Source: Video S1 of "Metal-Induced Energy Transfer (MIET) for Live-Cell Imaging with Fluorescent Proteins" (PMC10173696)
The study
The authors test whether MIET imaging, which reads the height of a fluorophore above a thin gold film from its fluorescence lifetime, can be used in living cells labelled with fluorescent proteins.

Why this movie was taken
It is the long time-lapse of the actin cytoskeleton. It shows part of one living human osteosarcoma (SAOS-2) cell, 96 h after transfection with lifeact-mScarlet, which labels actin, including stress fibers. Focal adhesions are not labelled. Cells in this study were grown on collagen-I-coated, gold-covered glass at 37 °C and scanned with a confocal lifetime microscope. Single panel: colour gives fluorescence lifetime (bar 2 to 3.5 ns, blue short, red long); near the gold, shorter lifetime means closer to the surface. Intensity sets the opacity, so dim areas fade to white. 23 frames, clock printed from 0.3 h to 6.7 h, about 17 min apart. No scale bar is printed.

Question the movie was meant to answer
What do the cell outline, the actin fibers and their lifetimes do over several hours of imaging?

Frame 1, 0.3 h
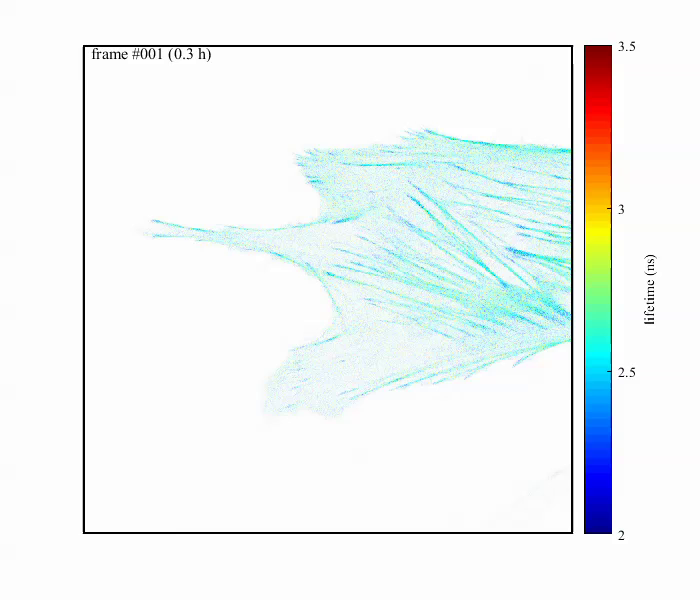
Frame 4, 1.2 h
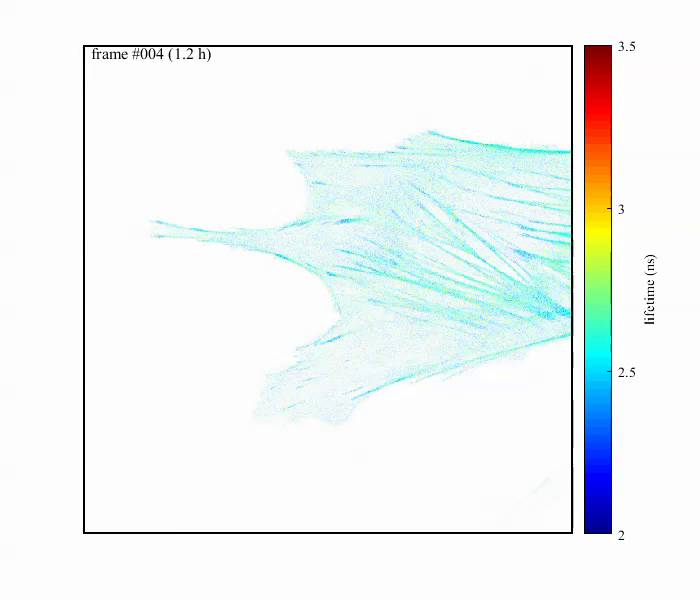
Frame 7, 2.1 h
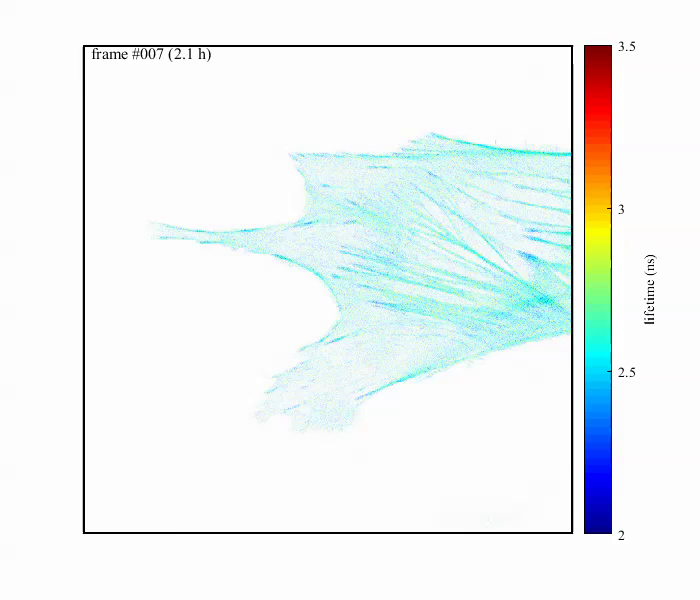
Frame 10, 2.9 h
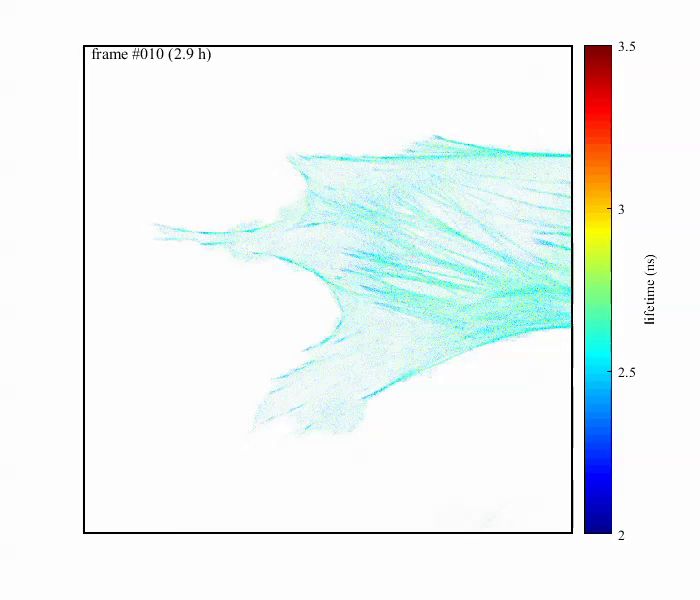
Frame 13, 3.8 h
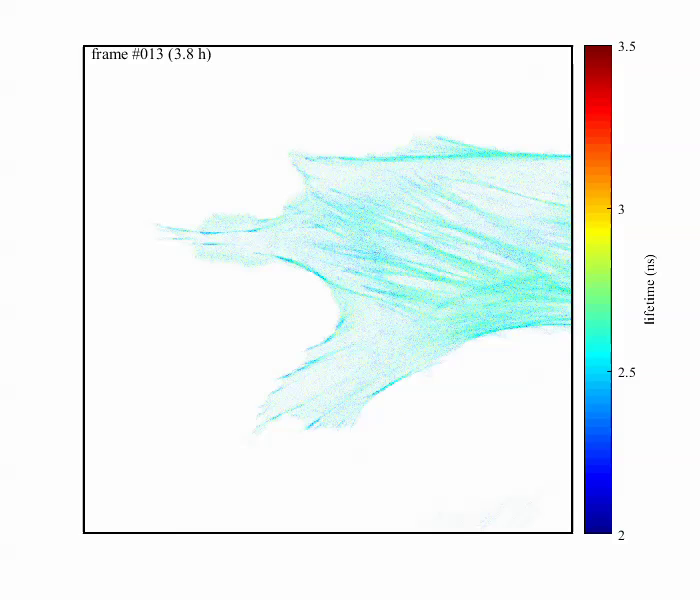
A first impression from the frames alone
A focused fiber node opens into a broad curved band as one internal anchor disappears. Seen: at 2.1 h oblique fibers converge on a compact node and a short thick short-lifetime segment near the cell body is strong. By 2.6 h the node is a broad band with a curved bundle and the segment is thin; by 2.9 h it is nearly gone. The side margin moves inward and smooths in the same period. Steep fibers fade rather than only turning. Inference: release of an adhesion could let tension redraw the network within one or two frames. The reverse is equally possible: reorganization of the node could unload the anchor, and adhesions often shrink when tension drops.

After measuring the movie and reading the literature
Cell's internal cable hub becomes a curved band
In one living bone-cancer cell, a hub where actin cables met turned into a curved band beside a retracting edge in under an hour, at about the time a nearby low-lying fibre end that had been creeping inward for hours shrank away; which caused which cannot be told.

What cannot be tested comes first. This is one event in one cell in one movie, sampled every 17 min, with actin as the only label. Adhesions, force and cause are therefore inferred, and the paper has no second movie of this kind.

The event itself is real. A fan of actin fibres converges on a hub near the right edge of the field. Between frames 6 and 9, about 50 min, mean fibre direction there falls from 27° to 3° and stays low; this holds in 10 of 10 analysis settings. The bright hub stretches into an arc that can be followed from frame to frame. The steepest fan fibres fade, but that began soon after the movie starts.

The nearby short-lifetime segment also disappears, in 4 of 4 settings. Figure 5 of the paper shows fibre ends as low points in another cell, so an adhesion is a fair inference. It was no fixed anchor: it slid inward about 6 µm before vanishing, and so did 2 of 2 neighbouring segments. Brightness rose as it faded and the neighbours persisted, so focus and bleaching do not explain it.

Which came first? The hub is half turned at about frame 7.4-7.8 and the segment half lost at about 8.3-9.1. That leans against release of the segment redrawing the network, but both first drop clearly in the same interval, and force may fall before an adhesion shrinks. The data cannot decide.

The lower margin had been retreating from the start, and its inward bow grew from about frame 6 to frame 13. My preferred reading, at about even odds, is a common cause: retraction of that side remodels the network into a concave arc and draws internal adhesions inward until they are lost.

Several measurements cut against a neater story. Loss did not proceed by distance from the hub. The hub's bright point had been at its frame-7 position earlier. Lifetime at the hub rose from 2.555-2.580 to 2.62 ns as it opened, which might mean it let go of the surface, but a lower-lamella patch rose as well, later and by a similar amount.

The ingredients are known: retraction-driven sliding and loss of adhesions (PMC12642665), fusion into contractile bundles with loss of slack fibres (PMC4714978) and concave contractile arcs (PMC8391736). The passages and figures I read in the source paper do not describe the event. It is a modest new example.

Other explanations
1. Wedge release causes the node to open (the reader's lead). FOR: both drop first in f7-8, haze joins them in f6-7. AGAINST: wedge half-loss comes after node half-turn (4 settings, 5 boxes); no bright cable joins them; steep fibres were fading hours before. Not excluded, since force can fall before the mark shrinks. About 0.13.
2. Node reorganisation unloads the wedge (the reader's reverse). FOR: the order leans this way. AGAINST: no visible link; the wedge was already sliding, and 2 of 2 neighbours without a visible link were lost too. About 0.2.
3. Unlinked fading of the fan plus actin moving in from beyond the right edge. FOR: steep fibres fade, node is at the field edge. AGAINST: a bright bundle can be followed from node (f7) to arc (f8-9). About 0.12.
4. Display, focus, drift or bleaching: under 0.05 for the event. FOR: 20% brightness jump at f6-7. AGAINST: neighbours persist while the wedge fades, total brightness rises f8-10, and the turn is lasting. The small node-lifetime step is separate: about 0.4 that it reflects higher or thicker actin filling the area, not detachment.

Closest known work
Nearest, PMC12642665 (bioRxiv 2025; opened, passages): local edge retraction raises retrograde actin flow that tugs mature adhesions toward the cell centre, relaxes the attached stress fibre and triggers disassembly with 'backsliding'. Same: retraction with inward sliding before loss. Differs: seconds to minutes at single adhesions, no fan hub becoming an arc. Left as new: only this particular sequence in one SAOS-2 cell.
PMC4714978 (opened, passages): arcs fuse into thick contractile bundles and slack fibres are disassembled. Differs: U2OS lamella arcs in centripetal flow.
PMC8391736 (opened, passages): concave contractile arcs line cell edges, shape set by line and surface tension. Differs: micropatterns, gels, scaffolds.
PMC3718327 (review; opened, passages): abrupt loss of a dorsal fibre can dissolve its attached adhesion, the analogue of rival 2. Differs: no such event shown in the passages read.
PMC10482382 (not opened; abstract only): actin cables at concave edges.

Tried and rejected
My own earlier claim that segments vanish in order away from the node: rejected, the upper (farther) one declines before the middle one. My earlier claim that the node had clearly moved by frame 7 while the wedge was intact: weakened, since the bright-point position is within its f1-2 range and the frame-7 turn is small. Splice, repeat or drift: none found. Focus or bleaching as cause of wedge loss: rejected. Fixed-box wedge lifetime: dropped because the wedge slides. Edge bow in f1-4: unreliable, faint margin. Conversion to nanometres: not attempted because colour bars and calibration curve disagree by eye. Repeat of node opening: none seen in f10-23.

